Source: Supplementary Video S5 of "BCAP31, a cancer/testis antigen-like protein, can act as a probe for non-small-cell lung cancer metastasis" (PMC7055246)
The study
The authors lower or raise BCAP31, a membrane protein of the endoplasmic reticulum, in three human lung cancer cell lines (A549, GLC-82, PLA-801D) and compare cell behaviour with matched controls.

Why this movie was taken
It is one of 23 recordings, one per cell line or condition. By the supplement's order, S5 is group AO: A549 cells transiently transfected with a BCAP31 plasmid (Lipofectamine 3000) to raise BCAP31; its control, AN', is a separate movie. Cells are unlabelled and live, imaged by digital holographic microscopy (HoloMonitor M4, 635 nm laser). Single panel, shown as a tilted 3D view. Grey level is not fluorescence; the bar runs from 0 (black) to 14 µm (white), apparently optical thickness/height. Scale ruler 0 to 200 µm; because of the perspective, it may not apply equally across the field. Methods state imaging every 15 min for 96 h; no clock is printed, and the span and interval of this file are unsure.

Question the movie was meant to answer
How do these cells move, and how do their shape, area and thickness behave over time?

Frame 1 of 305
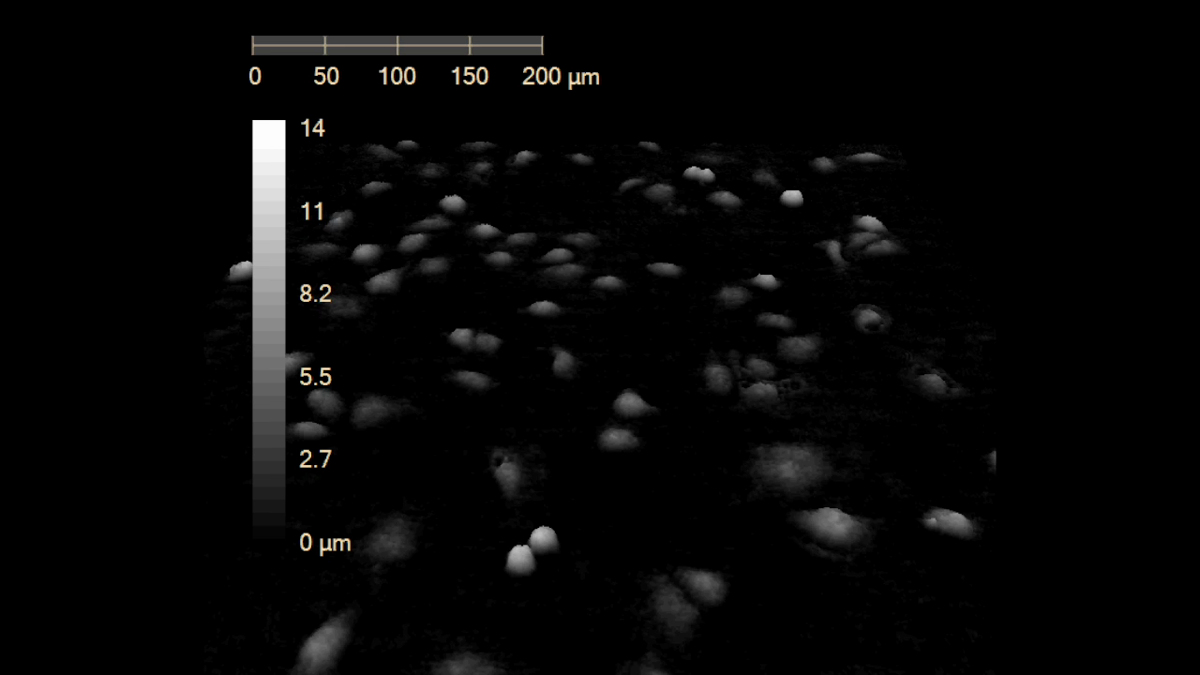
These are A549 cells, human lung adenocarcinoma cells that grow as an adherent epithelial sheet, carrying a plasmid meant to raise BCAP31. This ER membrane protein is known from other work to help sort and quality-control newly made membrane proteins and to be cleaved by caspase-8 during apoptosis, so extra BCAP31 could plausibly affect adhesion, migration, division or survival. Transient transfection reaches cells unevenly and is diluted by division, and nothing here marks which cells express it. Each cell's shape reflects a balance: actin-driven protrusion and adhesion flatten it, while cortical tension rounds it up, as at mitosis or on detachment.

The culture is sparse, with single cells, touching pairs and loose clusters separated by open substrate, leaving room to migrate and divide. Most cells are attached, forming low domes probably thickest over the nucleus, and some are spread much thinner and wider. Elongated or tapered cells suggest polarity, though one frame cannot show movement. A few compact cells are much thicker, near the top of the scale; two lying together may be new daughters, but poorly attached or dying cells would look similar. Small pits in a few cells, including one cluster, may be vacuoles, whose cause is unknown. Any effect of BCAP31 needs the control movie.

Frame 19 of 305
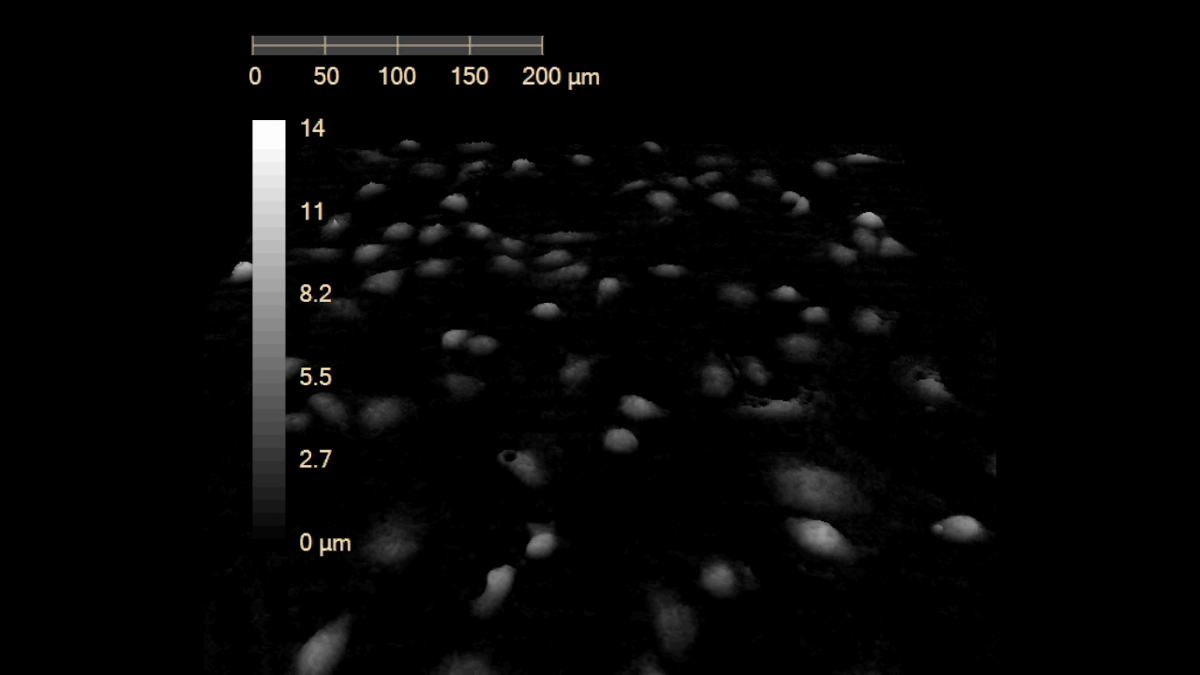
Some cells are completing division and re-entering the spread, migratory state. The two thick cells lying together in the foreground lose height, then one elongates and they part, which favours the earlier reading of new daughters over dying cells. After mitosis, cortical tension normally relaxes while adhesions and protrusions re-form, so such cells flatten. Farther back, a thick round cell becomes two abutting bodies late in the interval, probably cytokinesis, and a thick pair nearby thins and separates.

Elsewhere, cells crawl short distances and change shape without a shared direction, as expected of individual motility on open substrate. The foreground pair of flatter cells also separates, one becoming more compact. The pitted cluster cell stretches out with a ragged edge, and another cell's pit persists as a sharper ring. Persistence fits a vacuole, though a gap beneath a thin lamella is possible. No clear cell death is visible.

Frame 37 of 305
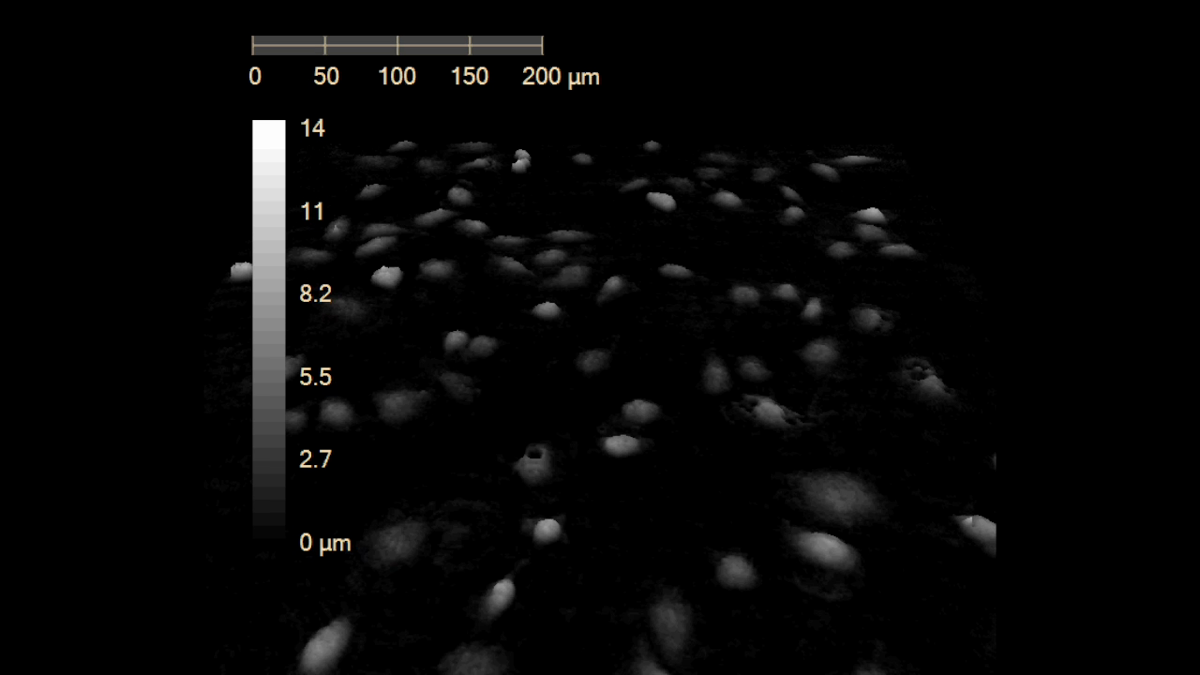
At least one more cell goes through mitosis in this interval. At the far edge, a low cell gradually thickens and rounds up to near the top of the scale, then appears as two abutting compact bodies. This fits cortical tension and adhesion loss rounding the cell before cytokinesis. The earlier back-row pair, read as probable cytokinesis, has now flattened and parted, which supports that reading. Two other cells become thicker by the end, perhaps entering mitosis, but contraction or partial detachment could look the same.

Other cells remain motile. The foreground daughters stay apart, one compact and the other tapered toward its sister, perhaps by a trailing tail. Two mid-field cells touch briefly, then separate, suggesting weak or short-lived adhesion.

The ringed pit travels with its cell, and pits become clearer in two others. Fluid-filled vacuoles are likely, since they would slow light less than cytoplasm, though thin gaps remain possible. Those cells stay attached, so vacuolation is not yet visibly lethal.

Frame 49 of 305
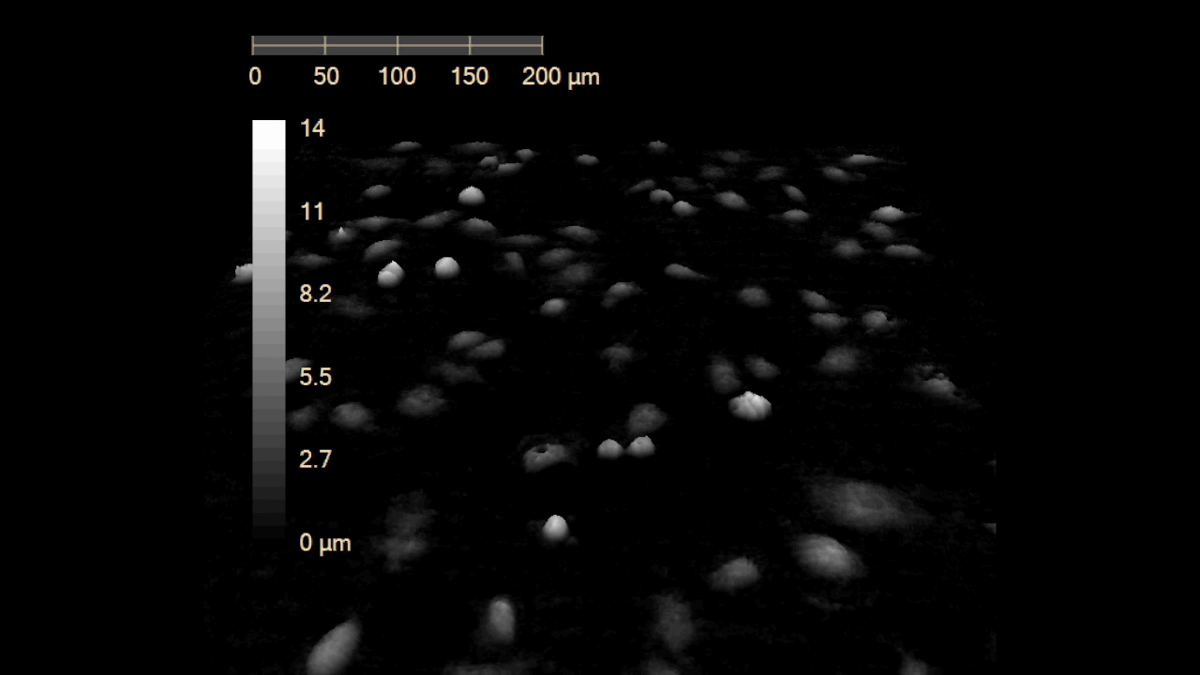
Several cells pass through mitosis in this interval. A mid-field cell rounds up beside a flatter neighbour, is caught round at only one recorded time point, then splits into two compact daughters. A back-row cell does the same, and its daughters are already lower. Rounding probably reflects stiffening of the actomyosin cortex as adhesions loosen, giving the spindle room. The far-edge pair has flattened and separated, supporting the division reading. Two more cells farther back thicken late, probably entering mitosis, while one that was already round develops a cleft that may be a furrow.

The ragged, pitted cell retracts its thin margins into a large, thick body with a creased top, widening by the end. Mitosis is likely, but contraction or blebbing remains possible, and phase errors could exaggerate creases. Its peripheral pits disappear as it rounds, so they may have been gaps in thin lamella rather than vacuoles. The ringed cell keeps its pit while spreading sideways, so a vacuole remains plausible there.

The compact foreground daughter still has not spread, while its sister loses its tapered tail.

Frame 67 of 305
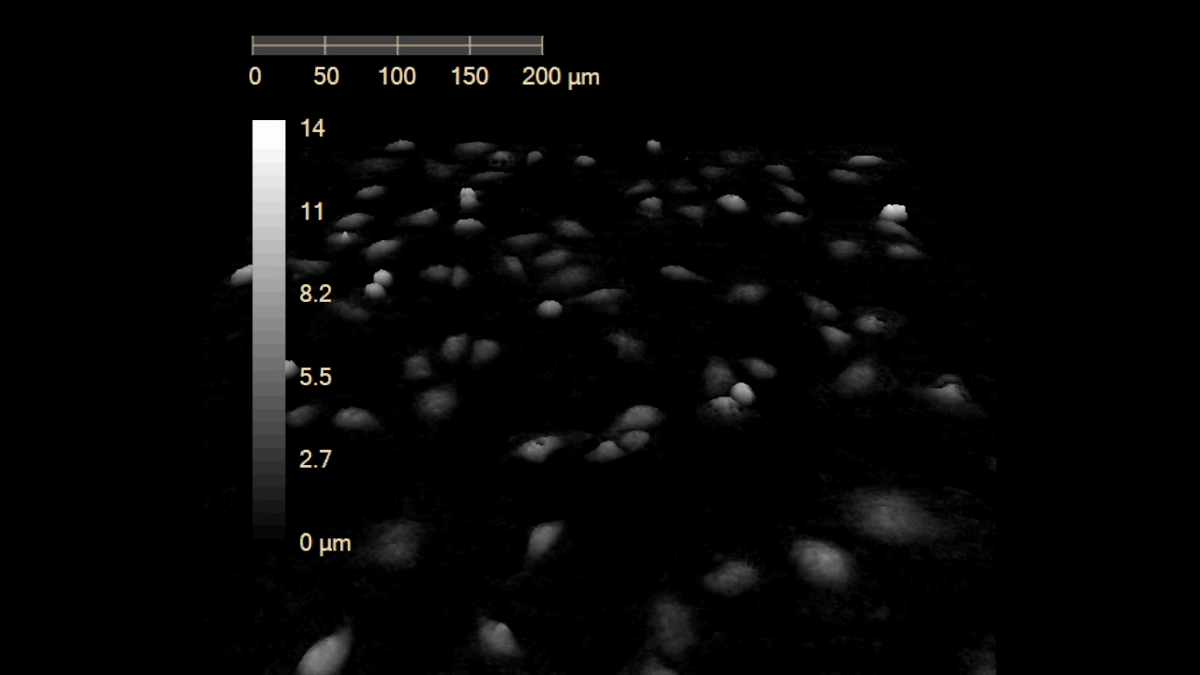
Cells that had rounded up now finish dividing, and their daughters re-spread at different rates. The large creased cell splits into two thick bodies, settling the earlier doubt in favour of mitosis. One daughter soon flattens beside its sister, which stays compact and thick, so the two rebuild adhesions unequally. Pits are visible in the flattened daughter; their return with spreading again fits gaps in thin lamella, although inherited vacuoles remain possible.

Farther back, both cells suspected of entering mitosis divide, and the clefted cell becomes two bodies, making its cleft a probable furrow. One of these pairs has already flattened, while the other two remain compact. The mid-field daughters also flatten and elongate against their neighbour, so proximity persists after division.

The slow foreground daughter finally lowers and tapers, showing that its spreading was delayed, not blocked. The ringed cell elongates and keeps its pit. Another back-row cell thickens late with a lumpy top, probably entering mitosis, though blebbing could look similar.

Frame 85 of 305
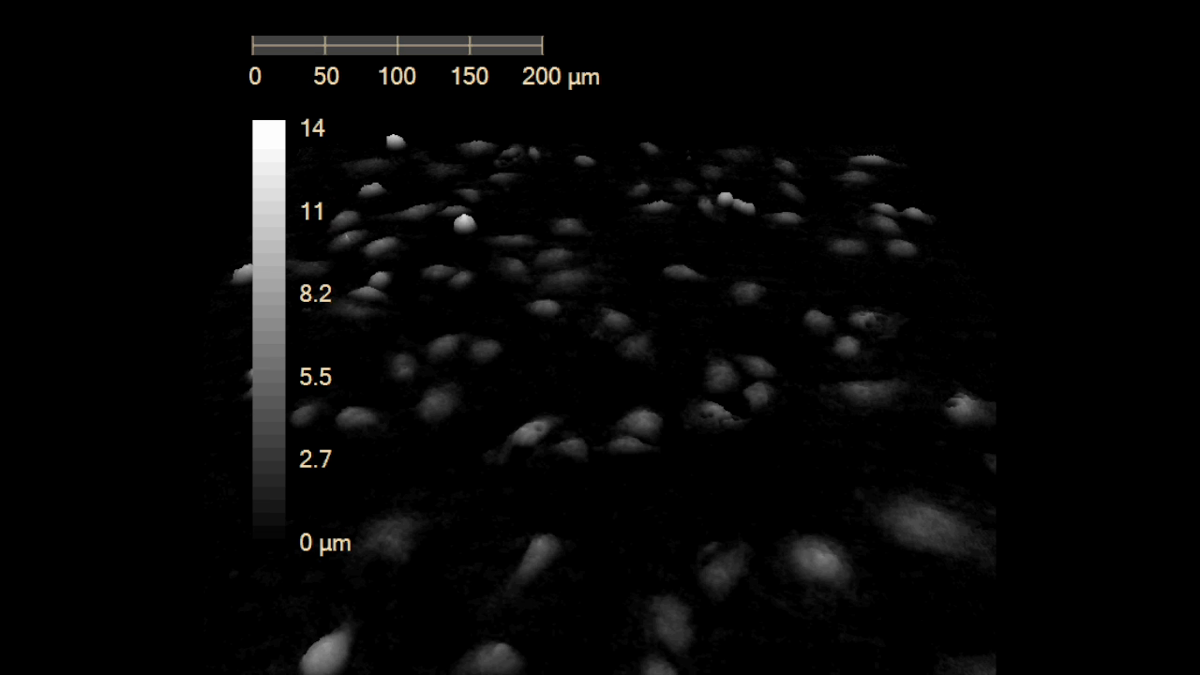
Division continues, and earlier daughters return to the adherent state. The lumpy back-row cell splits into two bodies that flatten, supporting mitosis over blebbing. Another back-row cell stays thick and round across two recorded time points, then becomes two abutting bodies: probably the pause for spindle assembly and chromosome alignment, followed by cytokinesis. Two more cells, one at the far edge, appear newly rounded at the end, probably entering mitosis. Each rounds up within a single recorded step, so its speed cannot be resolved.

The compact daughter of the large creased cell spreads to a thin sheet, then gathers itself and opens a gap from its sister, so their contact is not lasting. The sister's pits are still visible near its margin, again compatible with gaps or vacuoles. The ringed cell stretches, leaving a thin tail, and its pit becomes less distinct, weakening the case for a stable vacuole. One of the mid-field daughters leaves its sister and their flatter neighbour and crawls toward the ringed cell, so sisters that had stayed together after division can still part.

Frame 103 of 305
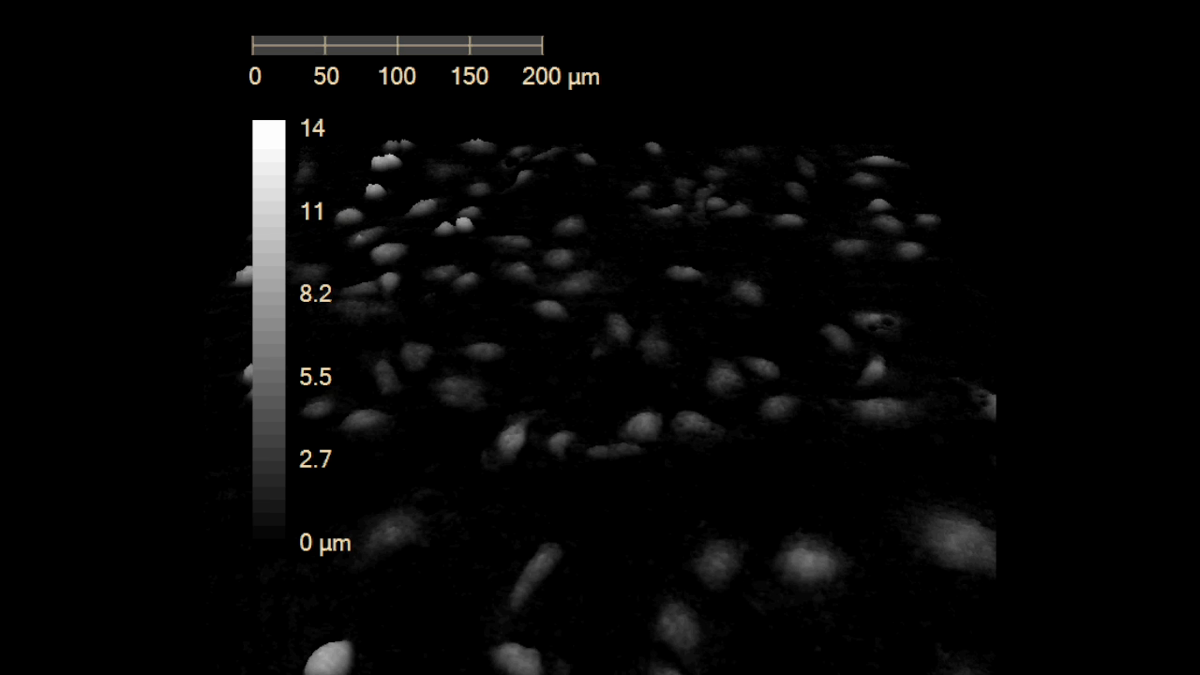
Both cells read as newly rounded now complete division, so mitosis holds for both. The back-row cell splits first, and its two daughters draw apart while staying thick; the far-edge cell splits later, yet its daughters are already low, so re-spreading again runs at each cell's own pace. The older thick pair in the back row flattens. Near the far edge, another cell thickens into a two-lobed body, possibly a new cytokinesis.

The four-cell group loosens: the unpitted sister pulls away and rounds slightly, while its pitted neighbour first bulges into a dome, then flattens and moves off the opposite way. Two behind them remain close, so contacts are rebuilt cell by cell. The neighbouring compact cell tapers as it moves, a polarised shape typical of crawling.

Pits stay visible while that cell is domed, which favours vacuoles over gaps in thin lamella alone. Two pits enlarge in the flatter cell farther back, which remains attached.

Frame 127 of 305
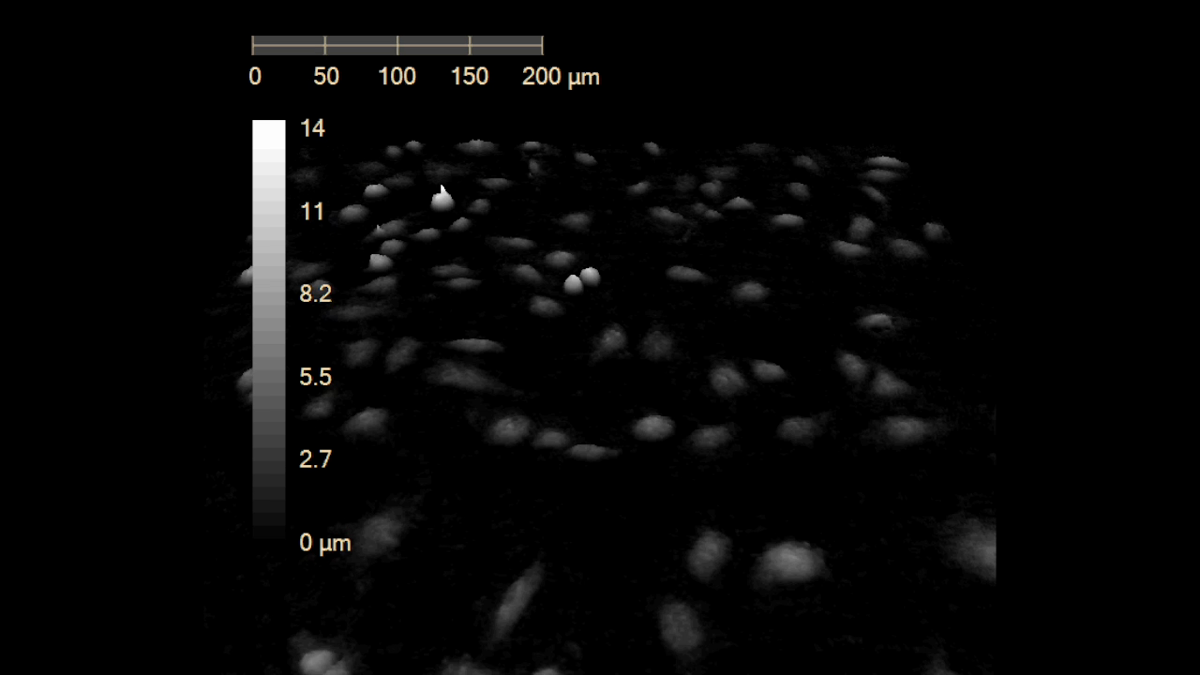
Three cells complete mitosis in this interval and another probably begins it, so division continues in this culture. A back-row cell rounds up, splits into abutting daughters, then flattens unevenly, one staying thicker. A mid-field cell remains low until late, rounds near the top of the scale and ends as two compact daughters. The thick foreground cell at the field edge rises from about 9 to 12 µm, then shows two equally thick bodies that drop to about 7 µm by the end; although it is cropped, this sequence fits rounding, cytokinesis and the start of re-spreading. An elongated back-row cell rounds last; its sharp peak is probably a phase error, not a protrusion. The two-lobed far-edge body has given way to low cells, supporting cytokinesis, and the older thick pair flattens.

Contacts keep turning over: the loosened group's thin, low member shifts from one pair toward two other cells, and farther back two tapered cells meet. These look like temporary contacts between motile cells.

The two large pits farther back become indistinct while that cell stays attached, suggesting vacuole shrinkage or masking by thicker cytoplasm, so their enlargement was not progressive.

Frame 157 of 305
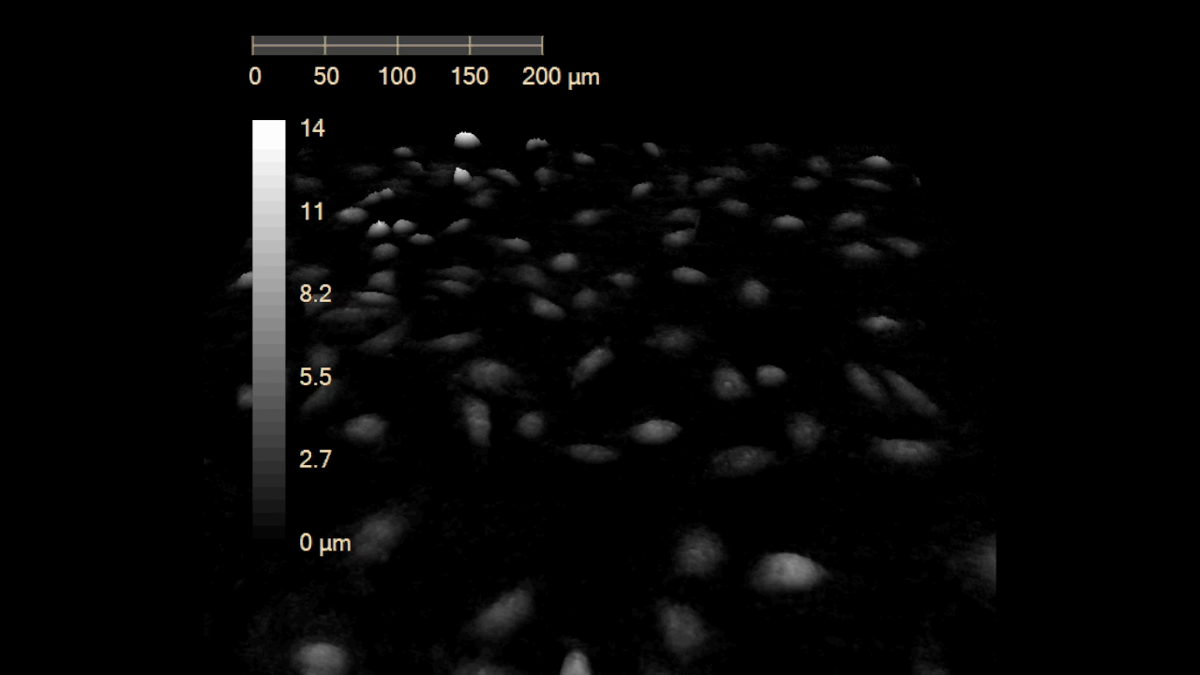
Division remains active, with three neighbouring back-row cells completing mitosis. The sharply peaked cell divides first; one daughter flattens while the other stays thick, confirming that it was mitotic. A second rounds and splits, and its daughters are low and elongated by the end. The third is still low and stretched when the second rounds, then rounds up and becomes two bodies that begin to part. This close timing may reflect shared ancestry, but their lineages are untraced. A far-edge cell thickens at the end, probably entering mitosis.

The mid-field daughters flatten quickly and remain apart, so adhesion recovers sooner there than in the peaked cell's thick daughter. Contacts also keep changing: in the foreground chain, the middle cell first tapers along one neighbour, then withdraws and becomes compact, while two cells farther along elongate side by side.

The cropped foreground daughters keep lowering, from two abutting bodies into one smooth dome less than 6 µm high with a broad thin skirt, as expected when they re-spread. They probably overlap in this view, though one may have moved beyond the field edge.

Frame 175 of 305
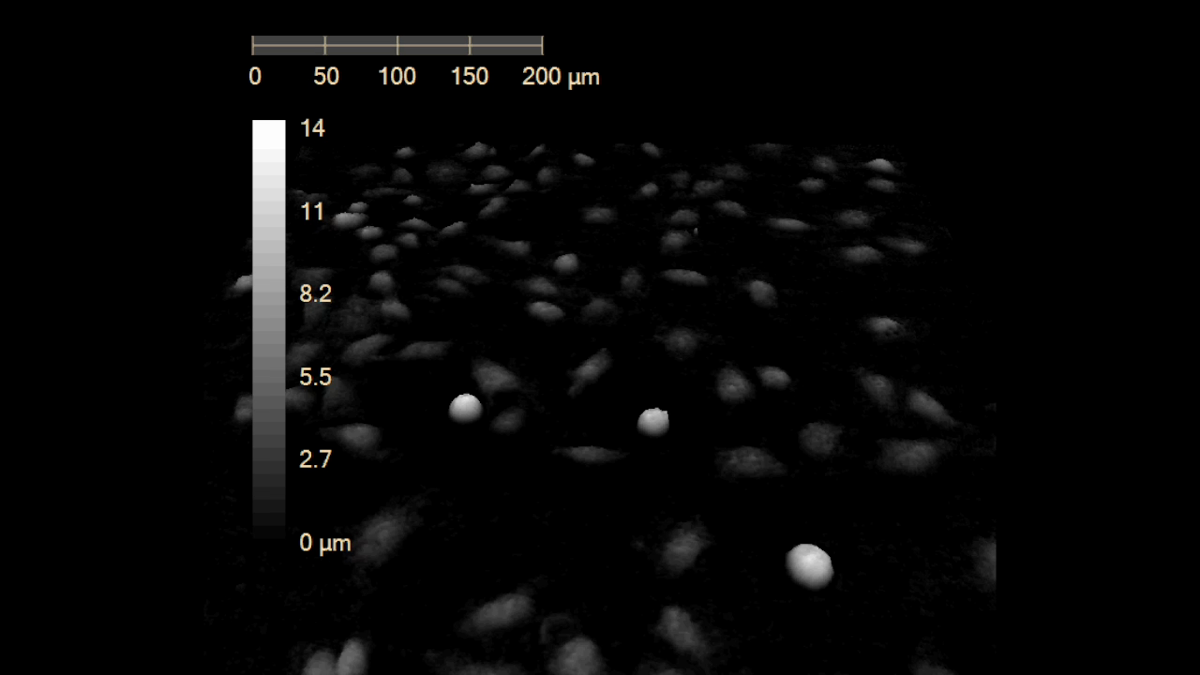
Three attached cells round up by the end of the interval, probably entering mitosis as cortical tension rises and adhesions release. They take different routes. The foreground dome thickens gradually, and the left mid-field cell first draws into a teardrop, perhaps with one end still anchored. The other mid-field cell stays a low dome until the last step. All three become compact and near the top of the scale without leaving their sites. Detachment or early death could look the same until they divide or re-spread.

In the back row, the peaked cell's thick daughter and the other recent daughters flatten. The thick far-edge cell narrows, then gives way to low cells; division is likely, though no furrow is seen.

The elongated side-by-side pair shortens and slides partly apart, so its alignment was temporary. The cropped foreground dome separates into two abutting bodies while staying only about 6 µm high. Without any rounding, a new division is unlikely; these are probably the earlier daughters coming back into view as separate cells, though an arriving neighbour is possible. Small pits line one attached cell's margin farther back.

